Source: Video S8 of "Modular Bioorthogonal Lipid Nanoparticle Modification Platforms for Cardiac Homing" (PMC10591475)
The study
The authors build a two-part protein that attaches to already formed lipid nanoparticles (LNPs). One part is a membrane anchor (supercharged GFP fused to SpyCatcher, coated with polymer surfactant). The other carries SpyTag and mCherry, with or without CshA, a bacterial fibronectin-binding protein. The two parts couple covalently. Coated LNPs are tested on C2C12 myoblasts and in live zebrafish larvae.

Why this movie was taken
It is one of a set comparing LNP coatings and control proteins in the heart, dorsal aorta and caudal vein plexus. Here the region is the heart of a 2-day-old larva, after about 2 nL (roughly 3 million) of LNPs was microinjected into the duct of Cuvier. The coating is "1:3": anchor plus mCherry-SpyTag, without CshA. Green is GFP (anchor part); red is mCherry (coupled part). Single panel, live confocal laser scanning, clock printed from 0 to 30.30 s, scale bar 50 µm. Genotype is not stated.

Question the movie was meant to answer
Where are the green and red signals in the heart region, do they coincide, and do they move or stay in place over time?

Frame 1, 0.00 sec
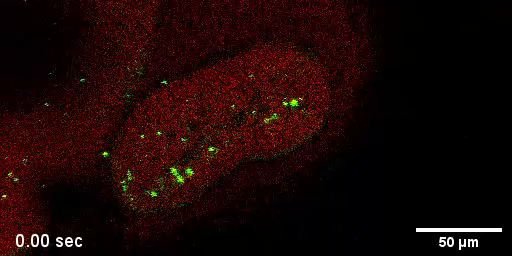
This is the heart of a 2-day-old zebrafish larva, known at this age as a looped atrium and ventricle with a thin endocardium inside a contracting myocardium. It normally beats two to three times a second. Blood returning through the duct of Cuvier enters the atrium, so injected LNPs reach the heart almost directly. Without fibronectin-binding CshA, this coating tests whether particles merely circulate or stick anyway, and whether anchor and coupled mCherry stay together.

The oval compartment, roughly 140 µm long, is probably a blood-filled chamber, though one frame cannot say which. GFP anchor is concentrated in puncta scattered through it and a few outside. The largest span several micrometres, far more than a single LNP, so they are probably clusters, or particles on or inside cells. mCherry-channel signal instead fills the compartment as a haze. A darker rim around it is more likely the fluid gap around the heart than the wall, and weaker haze continues in tissue beyond. Some puncta seem to carry both signals, but overlap with the haze could contribute. The haze may be uncoupled or shed mCherry protein in plasma, or partly background and autofluorescence. Whether the puncta are carried by flow or held at the wall cannot be judged yet.

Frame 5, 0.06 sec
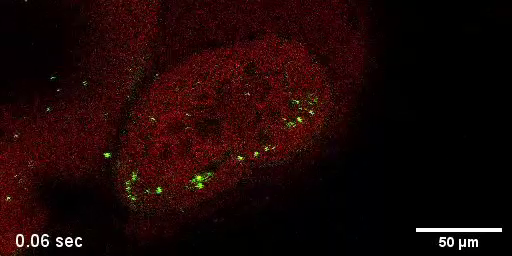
The chamber is filling, as in diastole: within 60 ms one long side has swung outward, so it is broader though about as long. Dark patches several micrometres across now show inside the mCherry haze. They are probably blood cells excluding the signal, which would fit mCherry-containing plasma, though the haze's origin remains open.

Many GFP-anchor puncta lay along the chamber's middle and now form an arc along its lower side and both ends, about 10 µm inside the dark rim. That suits clusters held on or in the endocardium, drawn together in the narrowed lumen and moved apart as it opens. Drifting with blood is not excluded, since single puncta cannot be matched confidently; one returning each beat would settle it. If the arc marks the lumen edge, the layer between it and the rim is the wall, endocardium to myocardium, and it too carries mCherry-channel haze. Puncta beside the chamber barely shift, so whole-larva drift is not the cause. Some puncta seem to carry both signals, without clearly proving coupling.

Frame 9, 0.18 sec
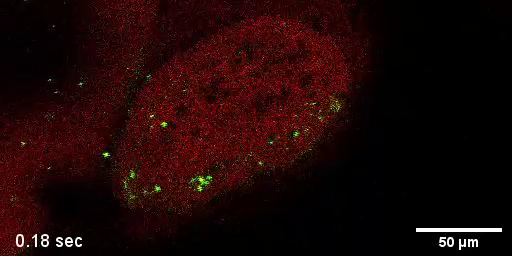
The chamber is still filling, but more slowly: the wall along the upper side and far end moves outward about 10 µm, most of it in the first 60 ms, while the lower-left end barely shifts. That end had already filled by 0.06 s, so relaxation probably began there and is now finishing at the far end.

Several GFP-anchor clusters at this quiet end, including the largest, keep their arrangement for 120 ms. Blood-borne particles would probably have been swept away, so these are most likely held on or in the lining, even without CshA. That weakens the drift explanation for this group, although a return through a full beat is still needed. Toward the far end, puncta spread outward with the expanding wall, but they change too much to match one by one. A bright punctum also appears within the chamber, either carried by blood or brought into focus.

The dark patches in the mCherry haze rearrange between frames, as moving blood cells would. The haze persists between the GFP clusters, so much of the mCherry signal does not coincide with anchor puncta.

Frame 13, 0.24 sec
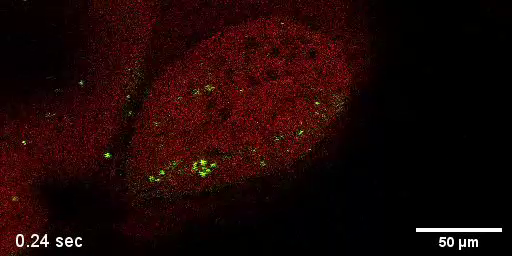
The chamber has begun to contract, starting at its lower-left end. The wall there and along the lower side has pulled inward by roughly 8 to 10 µm in 60 ms, while the far end stays expanded. Such uneven timing would fit a contraction wave, and the end that filled first is also the first to contract, though the direction of conduction needs later frames.

The largest GFP-anchor cluster moves inward with the wall by a similar distance and stays together, and its smaller neighbours probably follow. Blood-borne particles would be unlikely to track the wall so closely, so attachment or uptake is now better supported. The cluster resolves into puncta around a dimmer centre, about 13 µm across, perhaps vesicles around the nucleus of an endocardial cell or macrophage.

The bright mid-chamber punctum is gone and fainter ones appear farther up; flow or a change of focal plane could explain either. mCherry haze still fills the spaces between clusters.

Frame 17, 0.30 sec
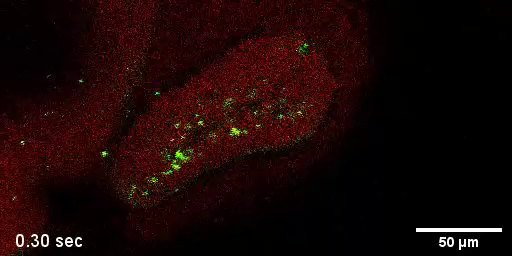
The chamber is in systole: in 60 ms both long walls have pulled in, narrowing it from about 80 to 55 µm, while the far end draws in and the lower-left end shifts slightly outward. All of it is now narrowed, but two frames do not establish a conduction direction.

GFP-anchor puncta gather into a band along the midline, much as at 0.00 s. This is what clusters on or in the endocardium should do as the lumen collapses, so retention without CshA gains support; individual clusters still cannot be matched reliably. Puncta beside the heart barely move. One near the far edge lies off the band, so not all need be on the collapsed part of the lining.

Between the band and the outer edge lies mCherry-channel haze some 15 µm deep, without cell-sized dark patches. This is probably thickened wall, myocardium plus cardiac jelly, so part of the haze is tissue signal or autofluorescence. It does not replace a plasma component: the haze is brighter in the filled lumen than in this wall layer, and the few dark patches now lie among the puncta, where remaining blood cells would be.

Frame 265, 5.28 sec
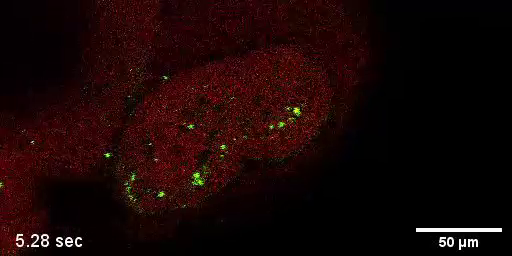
The clusters bearing the GFP anchor have stayed in the heart for five seconds, roughly 15 beats at about 0.35 s each. The large cluster on the lower side and the arc of puncta around the lower-left end are back in much the same arrangement, which largely meets the test of return I set. Freely circulating particles would have been washed out within a few beats, so these are most likely bound to or taken up by the lining, even without CshA. The stationary punctum just outside that end also persists.

Not all the GFP behaves this way. In the haze-filled tissue beside the lower-left end, faint puncta creep toward the heart at about 8 µm/s, so that tissue is probably a vein bringing particles in, seen near its slow edge.

The chamber is now early in refilling: its lower-left half has reopened, with blood-cell-like dark patches inside, while the far end is still narrow and its puncta lie in a line. The lower-left end contracts first and relaxes first, supporting a wave travelling away from it, so it is probably the inflow side.

The mCherry haze remains diffuse, with no clear gain at the GFP clusters.

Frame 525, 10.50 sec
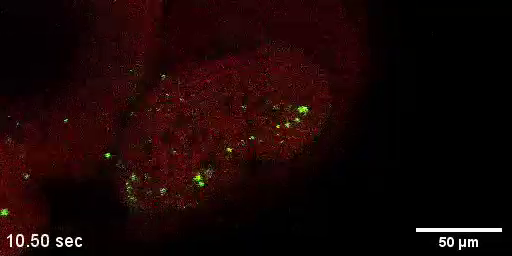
The heart still holds its GFP-anchor clusters after another 15 or so beats at roughly 0.35 s each, so retention without CshA is stable over ten seconds. At a comparable early-refilling stage, the arc at the lower-left end, the large lower-side cluster and the far-end row are all back in place. The far-end row spreads toward the wall during filling and returns to the midline as that end contracts, about 60 ms after the lower-left end. This extends attachment to clusters I could not match before, and supports a contraction wave leaving the lower-left end.

Two kinds of mid-chamber puncta can now be told apart. A bright one comes into view as nearly every contraction begins, at the same place, as a cluster on lining above or below the focal plane would. Those seen around full filling, as at 0.18 s, almost never return to the same place and are probably carried by blood.

Outside the heart, a bright cluster has entered the neighbouring vein-like tissue. Puncta there drift toward the heart, typically at about 10 µm/s, so it is more likely cargo in slow blood than captured particles.

The mCherry haze is dim here as at this stage of other beats, when the chamber is least filled, so no loss is implied. It does not concentrate at the far-end puncta, leaving coupling unproven.

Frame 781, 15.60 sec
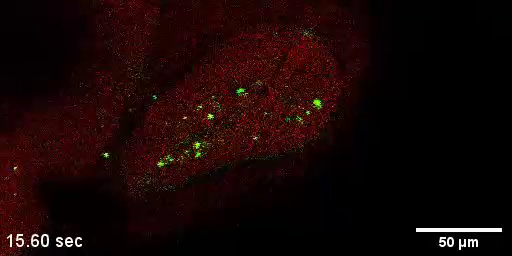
The heart has kept its GFP-anchor load through roughly another 15 beats, with no sign of washout. Early in this beat's filling, the lower-left arc, the large lower-side cluster and the far-end row were all back in nearly the same arrangement as at 10.50 s. Binding to the lining or uptake by it, without CshA, therefore still looks most likely. The clusters and the haze have dimmed together since the start, and so has the stationary punctum outside the heart, which suggests photobleaching more than loss.

The chamber is now contracting. Its lower-left end pulled in about 60 ms before the rest, as in earlier beats. The clusters have converged along the lumen, and two bright mid-chamber puncta have appeared. They return at this stage of most beats, so they are held clusters on lining drawn into the focal plane as the walls close in.

The bright cluster outside the heart has crept about 17 µm toward the heart in under two seconds and gone from view, as slow blood near a vein's edge would carry it.

Cell-sized dark patches filled the chamber in diastole and are now sparse, as expected if blood cells were expelled. Since mCherry-channel haze surrounded those cells and also spans the wall, it probably combines plasma signal with tissue background. The clusters look mostly GFP-dominated, leaving coupling unproven.

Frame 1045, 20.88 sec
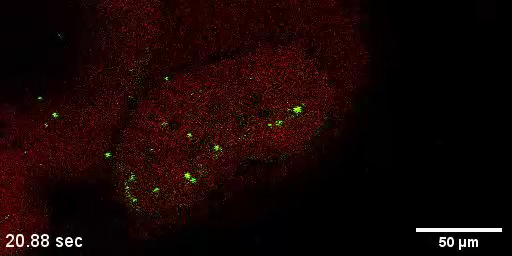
The heart has gone through roughly another 15 beats at about three per second and still holds its GFP-anchor load. The lower-left arc, the large lower-side cluster and the far-end row are again in place at early refilling, when the lower-left half has reopened and the far end is still narrow. Retention without CshA therefore spans twenty seconds, best explained by binding to the lining or uptake into it. One small cluster between the arc and the large cluster has dimmed to roughly half its starting brightness, faster than its neighbours, so it may be loosening or leaving the focal plane.

Bright mid-chamber puncta appeared again as this beat's contraction began. They lie elsewhere than at 15.60 s because this contraction was caught earlier; their return at matched stages favours held lining crossing the focal plane over chance passage in blood.

Outside the heart, a cluster is now present that was absent at 15.60 s. It creeps toward the heart at about 10 µm/s, like others in the same vein-like tissue, so it is probably carried in slow blood near the vessel edge and not held in tissue.

As contraction began, the mCherry haze was brighter in the still-filled far end than in the contracted end, supporting some plasma signal. It still does not concentrate at the GFP clusters, so coupling remains unproven.

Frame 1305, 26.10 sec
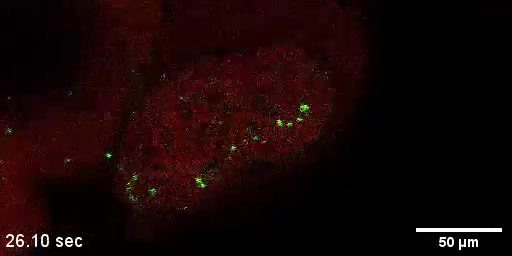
The heart still holds most of its GFP-anchor load after about 15 more beats of roughly 0.35 s, so retention without CshA now spans 26 seconds. The lower-left arc, the large lower-side cluster and the far-end row are again in place as refilling begins. One attachment has shifted, though. The small cluster between the arc and the large cluster slipped about 6 µm along the lining toward the lower-left end between roughly 22.5 and 24 s, switching back and forth before staying there, while its neighbours kept their places. It is probably loosely tethered, or carried by a moving cell process, whereas the others are firmly held.

The bright mid-chamber punctum of early contraction again returned to its usual place, as a held cluster on the lining would. A different one reached the upper wall as the chamber filled in this beat and stayed there for about 60 ms at full diastole. It was missing from that place at the next full diastole, so it was probably a blood-borne clump slowed at the wall.

The mCherry haze brightened first in the lower-left half during filling, then through the chamber, supporting a plasma component and inflow at that end. The haze still does not concentrate at GFP clusters, leaving coupling unproven.

The cluster outside the heart at 20.88 s has moved on, as expected in the vein-like stream; the punctum just outside the lower-left end remains.

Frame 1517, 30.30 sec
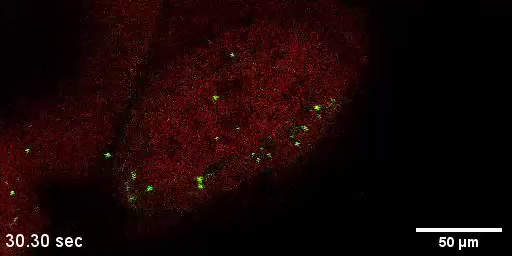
The heart has kept its GFP-anchor clusters for the full 30 seconds, about 87 beats, and is again well filled. The lower-left arc, the large lower-side cluster and the far-end row have spread apart with the expanding wall, after closing toward the midline in systole. Retention on or in the lining, probably endocardium, therefore does not require CshA.

The far-end row has also gained a member. A bright cluster was near this spot for one beat at 25.86 s, was absent at 26.22 s, and has been there at nearly every full diastole since about 26.5 s, moving with the wall. A circulating clump was probably caught, although a small change of focal plane could also bring one into view. The loosely held small cluster switched between two places about 7 µm apart before ending nearer the lower-left end.

A mid-chamber punctum returned to within about 6 µm of its place one beat earlier, but so do about one in ten such puncta, so this is no sign of holding; most are probably carried by blood.

Any apparent overlap is strongest when the chamber's mCherry haze is bright, as now, and weaker in systole. That suggests much of it is added haze; anchor–mCherry coupling on the clusters remains unproven. The haze probably combines plasma signal with tissue background.

Puncta in the neighbouring vein-like tissue mostly creep toward the heart. The movie cannot separate surface binding from uptake.

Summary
This heart chamber fills and contracts every 0.35 s, about 87 beats in 30.30 s, with almost no change in rhythm. Filling widens it (0.06–0.18 s). Contraction starts at the lower-left end (0.24 s) and closes the long walls by 0.30 s; the far end follows roughly 0.07–0.1 s later. The lower-left end also relaxes first, so it is probably the inflow side; which chamber this is remains unproven.

GFP-anchor clusters form two populations. One is held on or in the lining, probably endocardium: the lower-left arc, large lower-side cluster and far-end row spread as the chamber fills, gather in systole, and return beat after beat (0.00–30.30 s). The other passes through: puncta inside the full chamber almost never recur in place, and puncta in vein-like tissue beside the inflow end creep toward the heart at about 10 µm/s. Retention therefore does not require CshA here. mCherry-channel haze is brightest in the lumen around dark blood cells and weaker in the wall, so it probably combines plasma signal and tissue background.

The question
The movie answers this partly. GFP is concentrated in clusters along the lining, with others in the blood and neighbouring vessel; mCherry-channel signal is diffuse in and around the chamber. Most of it therefore does not coincide with GFP clusters (0.24, 5.28, 20.88 s). Some clusters seem to carry both signals, but their mCherry-channel excess over the surroundings is only about a quarter of the GFP excess for the large cluster, and no larger than the excess in the unused third display channel. Colour compression and haze can explain it, so coupling is neither shown nor excluded without separate raw channels.

Movement is clearer: the main clusters swing with each beat but stay (kymograph and 0.00–30.30 s), while the other population keeps moving. The haze fades by about 14% and the large cluster by about a quarter; a motionless punctum outside fades by about a fifth, so much of the dimming is probably bleaching. Single LNPs are not resolved, and binding cannot be separated from uptake.

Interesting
1. Retention is patchy and still changing. A small lower-side cluster slipped about 6 µm at 22.5–24 s and then switched between two places, and the far-end row gained a bright cluster at about 26.5 s. The first suggests a loose tether, the second a capture; refocusing is possible for either. A z-stack over minutes would separate them and give an arrival rate.

2. Which cells hold the particles is a guess. At this age scavenger endothelial cells of the caudal vein take up anionic nanoparticles through Stabilin-2 (PMC9665412), but this movie does not show whether endocardium does the same. Endothelial and macrophage reporters, lysosome dyes and stabilin-2 mutants would test it. Stopping the beat reversibly should leave held clusters in place.

3. A GFP punctum just outside the lower-left end barely moves while the adjacent wall beats (0.00–30.30 s). Its stillness is certain, its location is not: pericardial lining, a vein wall or a resident macrophage are possible. A z-stack with vessel, pericardial and macrophage markers would decide whether particles left the circulation.

